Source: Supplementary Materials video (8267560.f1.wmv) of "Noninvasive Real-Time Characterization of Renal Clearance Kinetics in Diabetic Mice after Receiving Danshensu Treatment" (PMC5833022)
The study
The authors use Multispectral Optoacoustic Tomography (MSOT) to follow an injected near-infrared dye, IRdye800CW, in live, isoflurane-anaesthetised female mice: diabetic db/db mice given Danshensu or vehicle, and nondiabetic db/+ controls. They time the peak dye signal in two regions of the right kidney as a measure of renal clearance.

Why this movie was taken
It illustrates the imaging in one mouse after tail-vein dye injection; its genotype and treatment are not stated. One cross-section through the kidney region (position 55.2 mm) is shown. Grey is the anatomical photoacoustic background; green is the signal assigned to IRdye800CW by spectral unmixing (arbitrary units, scales at right). The blue outline marks the right renal cortex, the purple outline the renal pelvis. The printed clock runs from about 7.5 s to 15 min 20 s, about 7.5 s per frame; its zero relative to injection is not stated. Scale bar 3 mm.

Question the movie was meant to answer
Where in the section does dye signal appear, and how does it change over time in the two outlined kidney regions?

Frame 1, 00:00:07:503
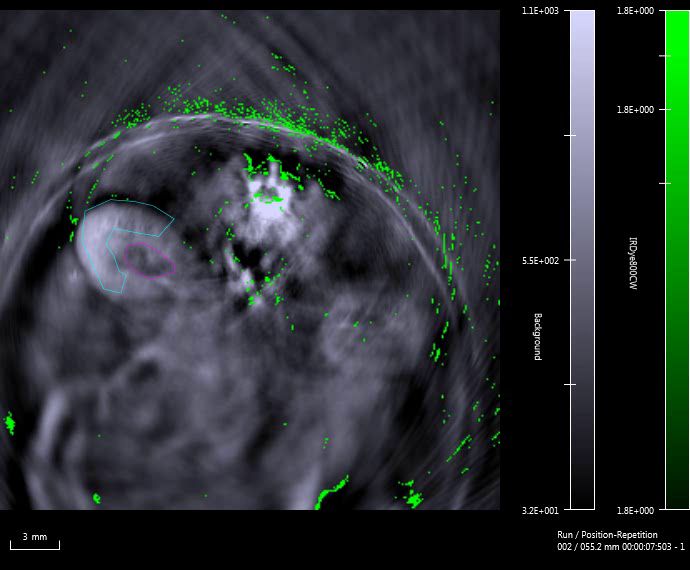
The right kidney is still free of detectable dye: no IRDye800CW signal falls within the outlined cortex or pelvis. Either the dye has not yet arrived, or too little is there to be unmixed; because the clock's zero relative to injection is unknown, the frame cannot tell these apart. The scattered dye-assigned pixels along the skin, around the spine and even outside the body are probably unmixing errors, not tracer.

The unlabelled contrast comes largely from haemoglobin, so the blood-rich cortex stands out as a bright rim around the darker pelvis, where urine collects. The strongly absorbing midline tissue is probably the spine and its surroundings, with the great vessels likely just ventral to it.

Normally, renal arteries feed the glomeruli of the cortex, which filter plasma into tubules. The tubules reclaim most of the water and solutes, and the remaining urine drains through the medulla and papilla into the pelvis and then the ureter. IRDye800CW is a small, hydrophilic, anionic dye known to leave largely through the kidney. The experiment therefore tests when dye arrives in cortical blood and tubules and when it reaches the pelvis; the delay between their peaks reflects filtration and tubular transit, which diabetic kidney damage can alter.

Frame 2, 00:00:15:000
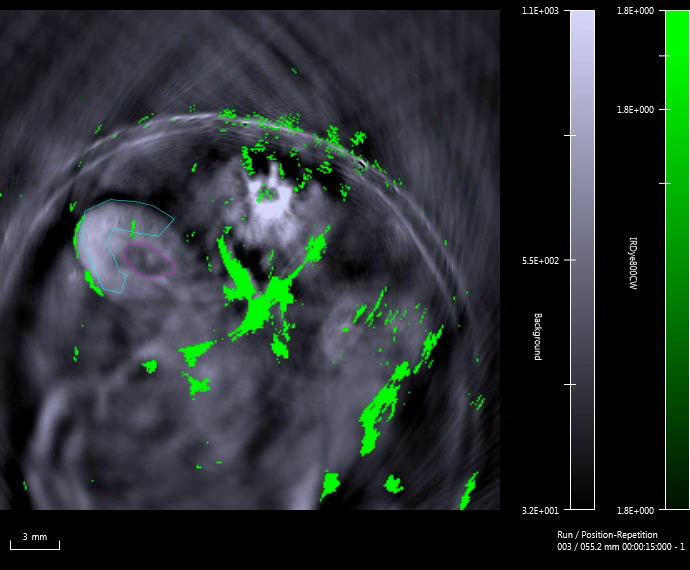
Dye has probably now reached the circulation in this section. Within one 7.5-second step, dense IRDye800CW signal fills a branching territory just ventral to the spine, where the aorta and caudal vena cava run. A tail-vein bolus ascends the vena cava, crosses the heart and lungs, then descends the aorta; in mice this takes only seconds, so the signal could be in either vessel or both. The oblique arms are probably branches. However, the left flank tissue also shifts by about 0.2 mm in this step, and movement while wavelengths are being collected can create false dye signal and streaks along tissue edges, so this frame alone does not prove arrival. A second band along the opposite flank may be perfused spleen or body-wall vessels, or the same error.

The right kidney is only beginning to take up dye: thin signal lines the outer cortical edge, with a small streak near the inner cortex, while the pelvis stays empty. This fits early dye in blood, before urine carries it to the pelvis, but it does not demonstrate filtration. Both ends of the dye scale read 1.8, so the marked area shows detection rather than concentration. Scattered skin pixels have thinned, supporting the unmixing-error reading.

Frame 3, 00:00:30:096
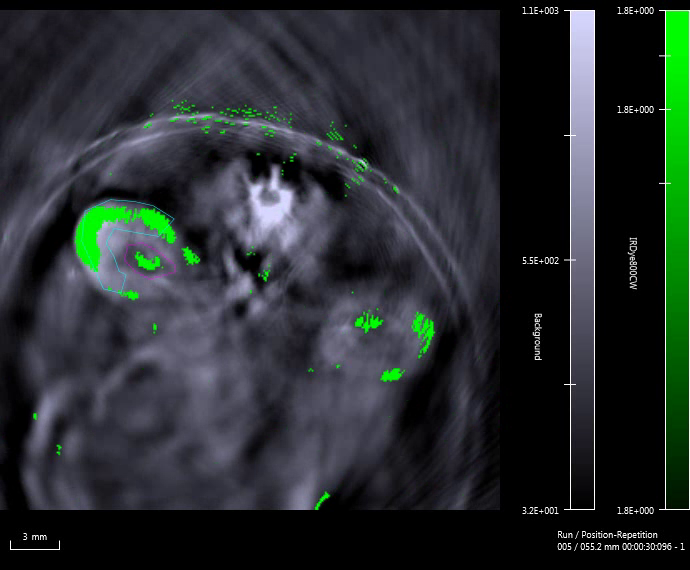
The right kidney is now taking up the dye. Between 15 and 30 s, IRDye800CW signal spreads from a thin edge into a thick crescent through the outer cortex, where glomeruli and proximal tubules are dense, while most of the great-vessel signal ventral to the spine drops out. The bolus has probably passed and diluted below the detection cutoff. Cortical signal outlasting it suggests that filtered dye is collecting in tubules, though cortical blood still contributes. The unmarked inner and ventral cortex need not be dye-free, since deeper tissue receives less light.

A compact patch has also appeared within the pelvic outline. This could be the first dyed urine, but only about 15 s after arrival is fast for full tubular transit, so dye in hilar vessels is at least as likely. The patch just medial to the kidney could likewise be a renal vessel.

On the opposite side, the flank band has given way to patches around a rounded organ, possibly the left kidney.

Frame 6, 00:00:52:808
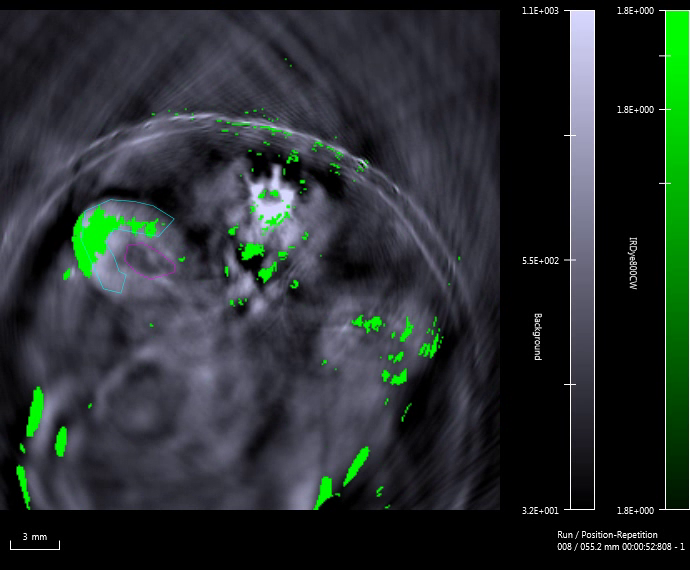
Dye in the right kidney is shifting deeper into the cortex. Over about 23 s, IRDye800CW signal withdraws step by step from the capsular edge of the dorsal cortex, while at the lateral pole it thickens toward the cortex's inner border. This is what filtered dye would do as it moves along tubules toward the medulla, with blood in the outer cortex clearing behind it. A changing detection cutoff could also contribute, so the shift does not prove tubular flow.

The pelvis is empty again: its patch had gone within one 7.5-second step, and the one just medial to the kidney shrank with it. That joint, brief appearance favours a first pass of dyed blood through hilar vessels over the first dyed urine, which should build up rather than vanish.

Signal has also returned ventral to the spine and along both lower flanks. Recirculating dye in vessels and body wall is possible, but marks over the strongly absorbing spine and skin suggest unmixing error contributes.

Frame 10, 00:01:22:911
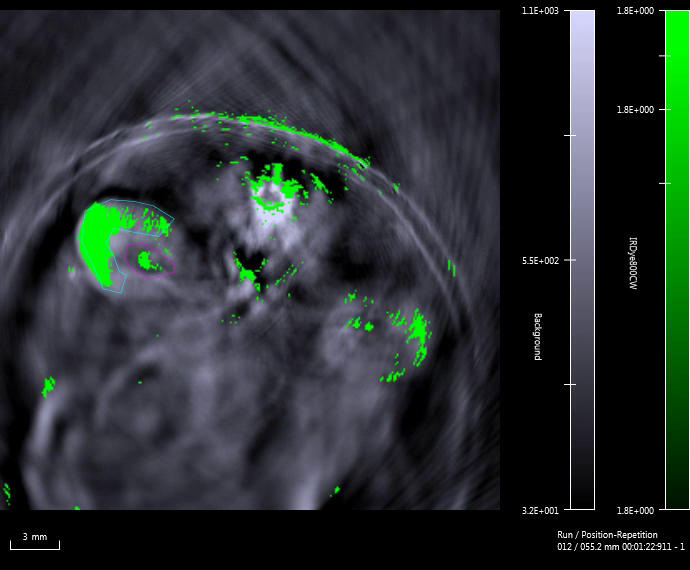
Dye is now entering the renal pelvis, probably as the first dyed urine. IRDye800CW signal appears at 1:07 on the pelvis's lateral side, facing the cortex, spans much of it by 1:15 and persists as a central patch at 1:23. It arrives about 50 s after dye was first seen in this section, a plausible time for filtrate to pass through tubules and collecting ducts; in healthy mice imaged the same way, dye in the papilla and pelvis peaked at 1.5 to 3 minutes (PMC4556979). Unlike the earlier brief patch, it lasts three frames and is largest when signal ventral to the spine is absent, which argues against another vascular pass. The tissue between is mostly unmarked, so the route is inferred.

The lateral cortex stays loaded and its signal extends ventrally, as expected if filtration continues while early filtrate drains. In the dorsal cortex the signal stays deep, centred about 1.7 mm beneath the capsule, until 1:15 and then moves back outward at 1:23; along the lateral capsule it comes and goes between frames. The inward shift therefore lasted several frames dorsally but did not hold everywhere.

On the opposite side, patches now form a partial rim around the rounded organ, strengthening its identification as the left kidney.

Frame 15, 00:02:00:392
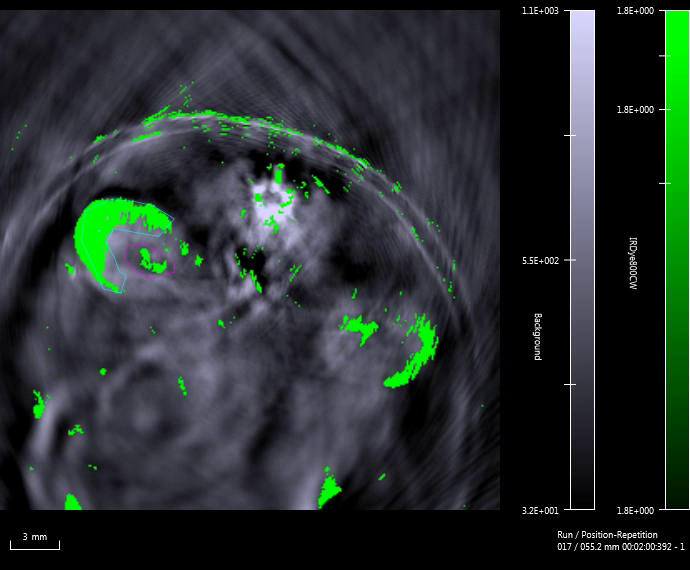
Both kidneys are now retaining dye, and the right cortex is probably filling with filtrate faster than it drains. From about 1:45, IRDye800CW signal joins into a solid crescent through the dorsal and lateral cortex and thins ventrally. Meanwhile, signal around the great vessels becomes sparse, nearly disappearing at 1:52 and returning only as specks. Dye held in tubules explains this better than dye in blood, though detection is not concentration, and proximal tubule uptake is not excluded. Signal works back toward the capsule over about 20 s rather than in one jump. Continued filtration refilling the outer cortex behind a first wave of filtrate would do this, but a slowly changing detection cutoff would too.

The pelvis stays marked in every frame but does not steadily fill. This supports dyed urine, perhaps with inflow roughly matched by drainage into the ureter. From 1:45, a strip runs from the medial cortex toward the midline, then breaks into spots; it could be a renal vessel, the proximal ureter or kidney edge.

The opposite organ now has a continuous outer crescent and a separate medial patch, strongly suggesting the left kidney's cortex and possibly its pelvis or hilum.

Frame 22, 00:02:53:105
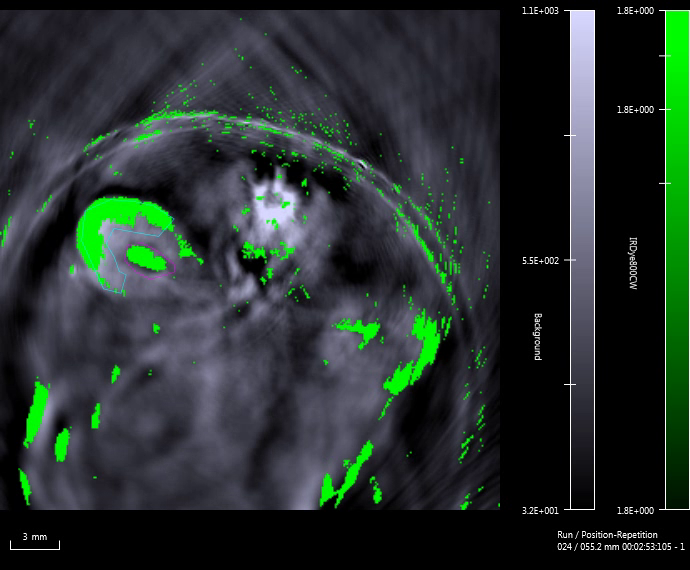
The right renal pelvis is now filling with dyed urine. IRDye800CW signal grows from a broken patch at 2:00 into a solid oval by about 2:15, then holds its shape through 2:53, even as signal around the spine and great vessels comes and goes. That steadiness is hard to explain by blood and strengthens the urine reading. The oval lies mainly in the cortex-facing part of the outline, where the papilla would empty its collecting ducts. Collecting ducts reclaim water, which probably helps concentrate the dye. My suggestion that inflow was already matched by drainage was premature: inflow probably exceeded drainage at first. The later stable area does not show a plateau, because concentration could still rise above the cutoff.

The dorsal and lateral cortex stays loaded, so tubules are probably still supplying dye, but its marked area drops by about a quarter just after 2:00 and a small gap opens at the crescent's inner dorsolateral margin. The ventral end of the crescent thins at the same time and regains only scattered marks from about 2:38. Filtrate leaving those parts could explain both; weaker light at depth could too.

Signal medial to the pelvis persists near the hilum, where renal vessels and proximal ureter are both candidates. The left kidney keeps its medial patch while its rim flickers, showing no clear trend.

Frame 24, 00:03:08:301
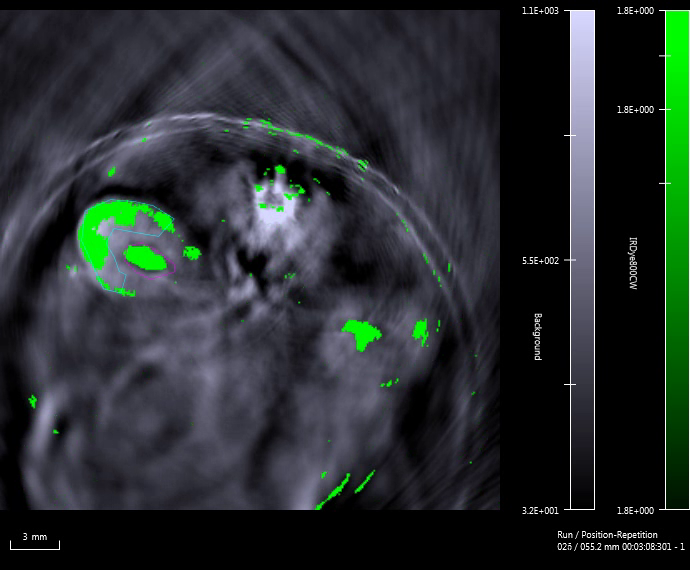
The left kidney is now probably collecting dyed urine as well. Its medial patch consolidates over three frames from a ragged strip into a compact block, even as signal falls along the flanks, the skin and ventral to the spine. A local rise against that general loss is what urine gathering in a pelvis would give, as in the right kidney, although hilar vessels are not excluded. The left outer rim shrinks from a long crescent to a small lateral patch, but it has flickered before and fades together with the flank signal, so this could be a detection change rather than cortical emptying.

The right pelvis keeps its solid oval and the dorsal and lateral cortex stays loaded, so both compartments still hold dye as blood and body-wall signal thins. Marks at the ventral end of the cortex increase slightly again, so the thinning there is weak evidence for filtrate leaving. The spot just medial to the right hilum becomes compact, still either vessel or proximal ureter.

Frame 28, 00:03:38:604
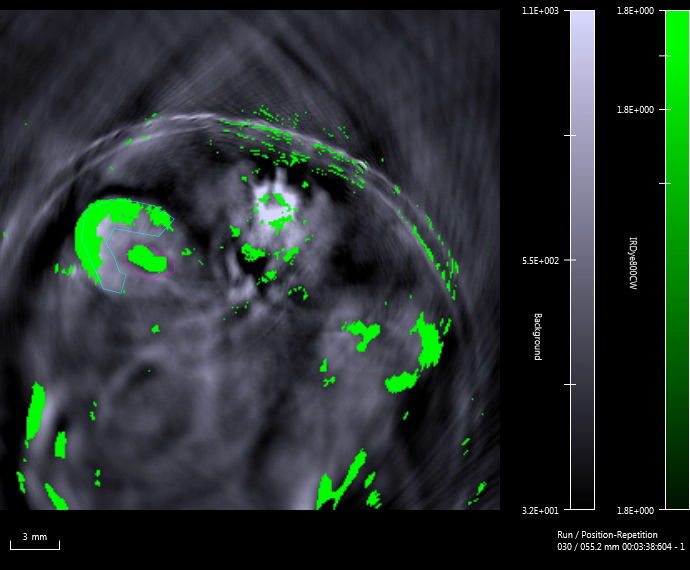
Both kidneys still hold dye in cortex and central region, with no net filling or emptying over these 30 s. Instead, the two kidneys switch together between two patterns. At 3:15 and 3:38, IRDye800CW signal reaches the right capsular edge, even slightly past the outline, and forms a long left rim, while the right pelvic oval and left medial patch shrink. At 3:23 and 3:31, the rims thin and both central patches broaden again.

Urine cannot plausibly move from pelvis back to cortex and return within one or two 7.5-second steps. Nor do the kidneys visibly move: within the section their anatomy stays in place to about 0.03 mm across these frames. A shared change in how dye is separated from blood is therefore the likeliest cause. Breathing across the imaging plane, or between the wavelengths used for unmixing, could still contribute, because a single section cannot show it.

The left patch's consolidation at 3:08 was therefore probably one phase of this alternation, not evidence of new filling. Its persistence still fits retained urine, and the right pelvis likewise never empties. Signal over the spine and skin fluctuates too, so blood dye cannot be read there.

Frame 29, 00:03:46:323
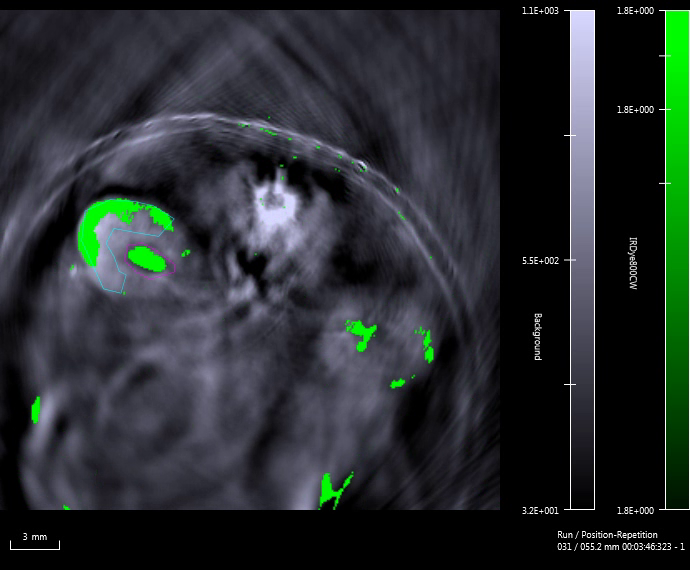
Neither kidney shows a real step in dye handling here; over 7.7 s dye detection falls in every compartment at once. IRDye800CW signal thins along the right capsular edge and breaks up along the left rim, while the right pelvic oval also shrinks by about a tenth and the left medial patch by about a fifth. Cortical tubules and pelvis could not both empty that fast, and dye moving from cortex to pelvis would have enlarged the central patches, so a shared detection change is the likely cause. It differs from the alternation just before, because the centres do not broaden as the rims thin.

Signal over the spine, great vessels and skin almost vanishes, while the right dorsal and lateral cortex, right pelvis and left medial patch stay marked. Their survival makes them the most credible dye stores, consistent with filtrate in tubules and urine in the pelvis, probably with little dye left in blood. Two lower-flank patches also persist, so persistence alone does not prove renal retention.

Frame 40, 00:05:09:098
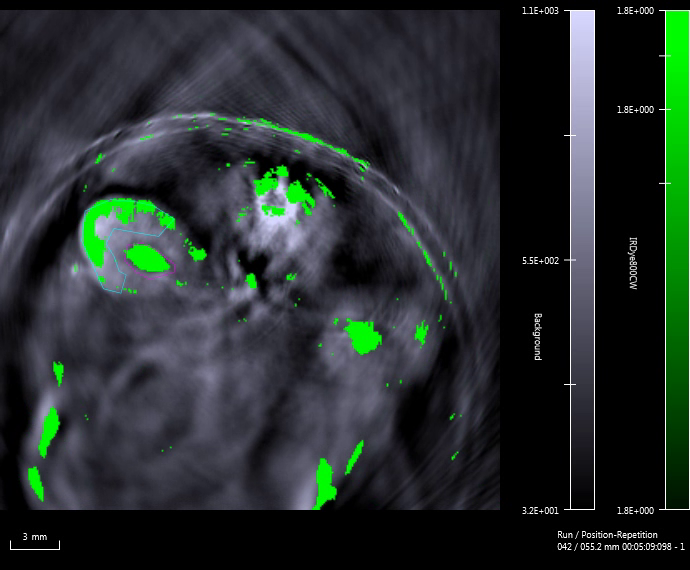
The right kidney has probably begun to clear its cortex while both kidneys hold dyed urine centrally. IRDye800CW signal covers roughly half of the outlined right cortex around 3:00 but only about two fifths on average from 3:53 to 5:09, with large swings between frames. The crescent thins from its inner margin, leaving a band beneath the capsule. Filtrate leaving the deeper cortex would do this, but weaker light at depth would also make falling dye drop below the cutoff there first; dye kept in outer cortical tubule cells is another possibility. The right pelvis stays a solid oval and becomes at most slightly fuller, as expected if tubules still deliver dye.

The left medial patch goes unevenly from a ragged strip to a compact block, largest at 5:09. Its rim does not recede in one direction: it returns at 3:53, 4:23, 4:38 to 4:46 and 5:01, and nearly vanishes at 4:54. A shift of dye from left cortex to pelvis is therefore not shown, although the rim's strongest returns get weaker.

The 5:09 rise over spine and skin is probably unmixing error rather than dye returning to blood. The spot medial to the right hilum fluctuates and is absent in some frames; it remains either vessel or proximal ureter.

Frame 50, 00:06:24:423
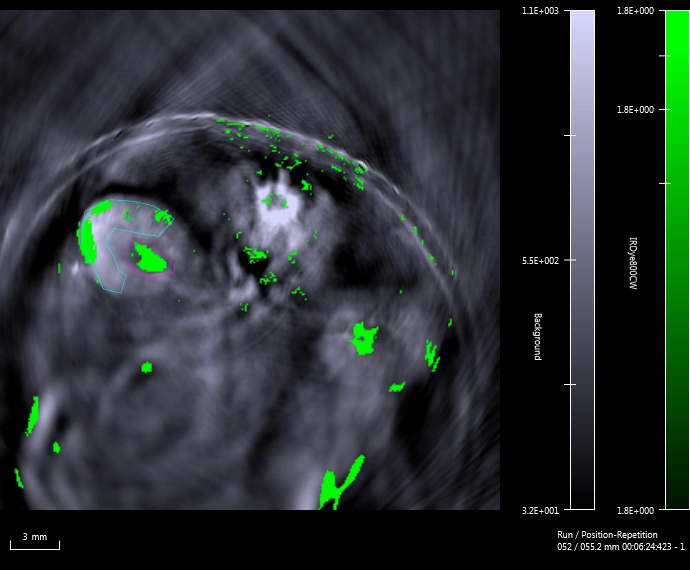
The right kidney keeps clearing dye from its cortex, and the pelvis now begins to lose it from the side facing the cortex. IRDye800CW signal thins along the dorsal cortex and its lateral band narrows through 6:01, while the pelvic oval stays nearly solid until 5:54 and then opens from its dorsolateral, cortex-facing part; the coverage of that part falls from about four fifths to one half by 6:24, and the ventral part is unchanged. That order fits falling plasma dye: less is filtered, tubules wash out, then the papilla's collecting ducts deliver less dyed urine. The sharp cortical drop at 6:09 coincides with signal over spine, skin and flanks and reverses at 6:17, so it is probably an unmixing change. Shrinking area shows dye falling below the cutoff, not how much remains.

The left medial patch persists, with a ragged gap at 6:24. Its rim is mostly sparse but returns at 5:39.

A small ventral spot, probably in or beside a gut loop, is a speck at 5:47 and larger at 6:24, though missing at 6:09. The same place was marked briefly as early as 1:30, so an intermittent unmixing error at that gut edge is likelier than bile-excreted dye.

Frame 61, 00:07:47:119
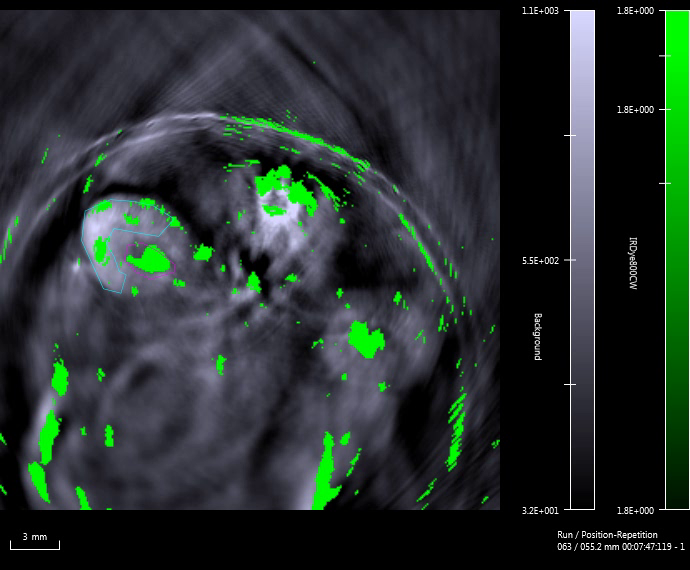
The right kidney still drains its cortex slowly, and its papilla is probably losing dye while the pelvis beyond it keeps dyed urine. After a brief return of the dorsal rim at 6:39, IRDye800CW signal in the cortex falls back to dorsal specks and a thin lateral band by 7:17, then thickens again at 7:39. The pelvic patch stays compact, but its cortex-facing part goes on thinning, from about half covered to two fifths, while the ventral part holds. Less filtrate arriving from plasma as tubules wash out would give this, with residual urine remaining nearer the outlet.

At 7:24 and again at 7:47 a small inner patch takes the place of much or all of the lateral band, and each time signal rises over spine and skin and a spot appears medial to the hilum; at 7:47 the surge reaches even outside the body. The band is back at 7:32. Unmixing error explains these switches better than cortical clearance or dye returning to blood, and the spine shifts slightly at 7:47, so movement probably contributes.

The left medial patch persists throughout, consistent with retained urine, and its rim returns briefly at 7:32. The gut-associated spot vanishes by 6:39 and barely reappears, weakening the case for bile-excreted dye.

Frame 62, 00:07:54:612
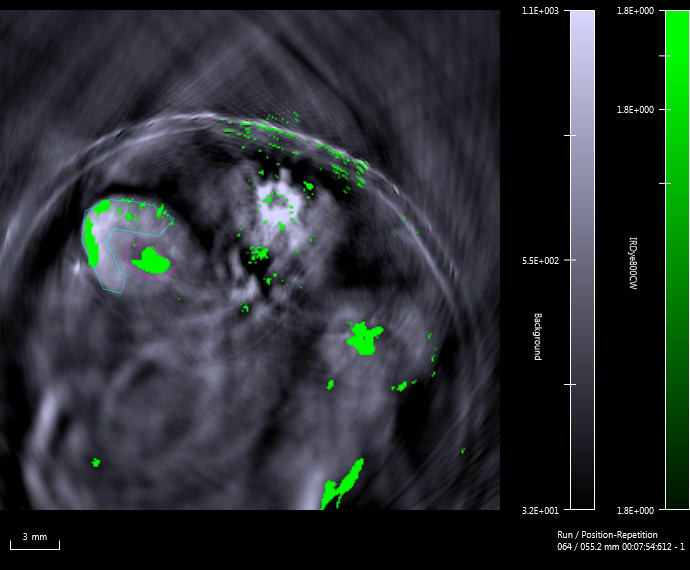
The right kidney still holds dye in its outer cortex as well as its pelvis, so the cortex had not suddenly cleared at 7:47. IRDye800CW signal returns as a lateral band just beneath the capsule, with specks along the dorsal cortex, while the inner lateral patch disappears. Tubules could not refill or move dye outward that quickly. Because the surge over the spine, skin and right flank subsides in the same step, this supports motion or unmixing error at 7:47.

The pelvic patch barely changes, as expected of retained dyed urine, and the left medial patch also persists. The remaining cortical dye could be late filtrate or dye held in tubular cells; this frame cannot separate them.

The spot medial to the right hilum is now gone. It also appeared with the surges at 6:09 and 7:24 and was nearly absent between them, so a detection change explains its loss better than a ureter emptying by peristalsis.

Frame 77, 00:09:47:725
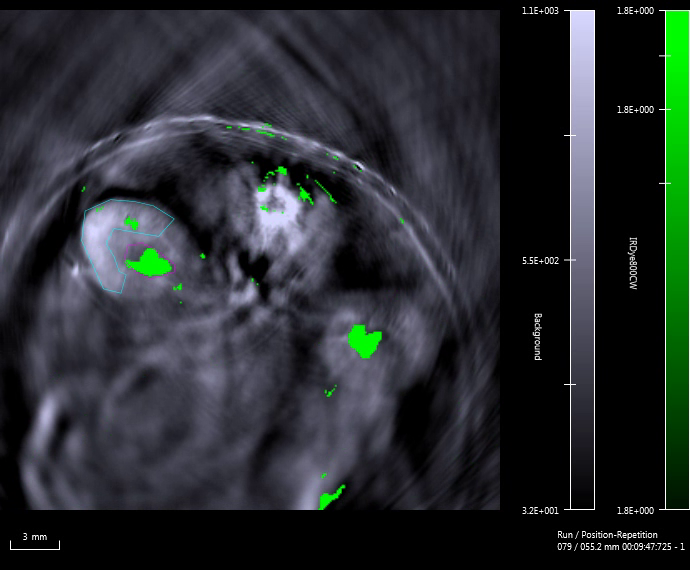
Both kidneys now lose their cortical dye at about the same time, while their centres keep dyed urine. The right lateral cortical band of IRDye800CW signal dips at 8:09, recovers at 8:17, frays at 8:32, breaks up with a brief dorsal rim at 8:47, and is down to specks by 9:09. The left rim flickers strongly until then, forming a long crescent at 8:39 and patches at 8:54, and is absent from 9:09 on. Falling plasma dye would affect both kidneys together: less is filtered and tubules wash out. A shared cutoff change is also possible, but both central patches hold or grow, so a general loss of detection fits poorly.

The right pelvic patch changes shape. It withdraws further from the cortex-facing side and spreads through the ventral part, so its centre lies about 0.4 mm nearer the ventral, hilar side than at 5:47, whereas the kidney itself moves less than 0.1 mm. Dye passing from the papilla into the pelvis proper would do this; a slight change of imaging plane is not excluded.

By 9:47 little cortical signal remains beyond a small inner dorsal patch. It stands out from about 8:02 and recurs in most frames; it is separate from the lateral inner patch seen at 7:47. It could be late filtrate near the medulla or dye held in tubular cells.

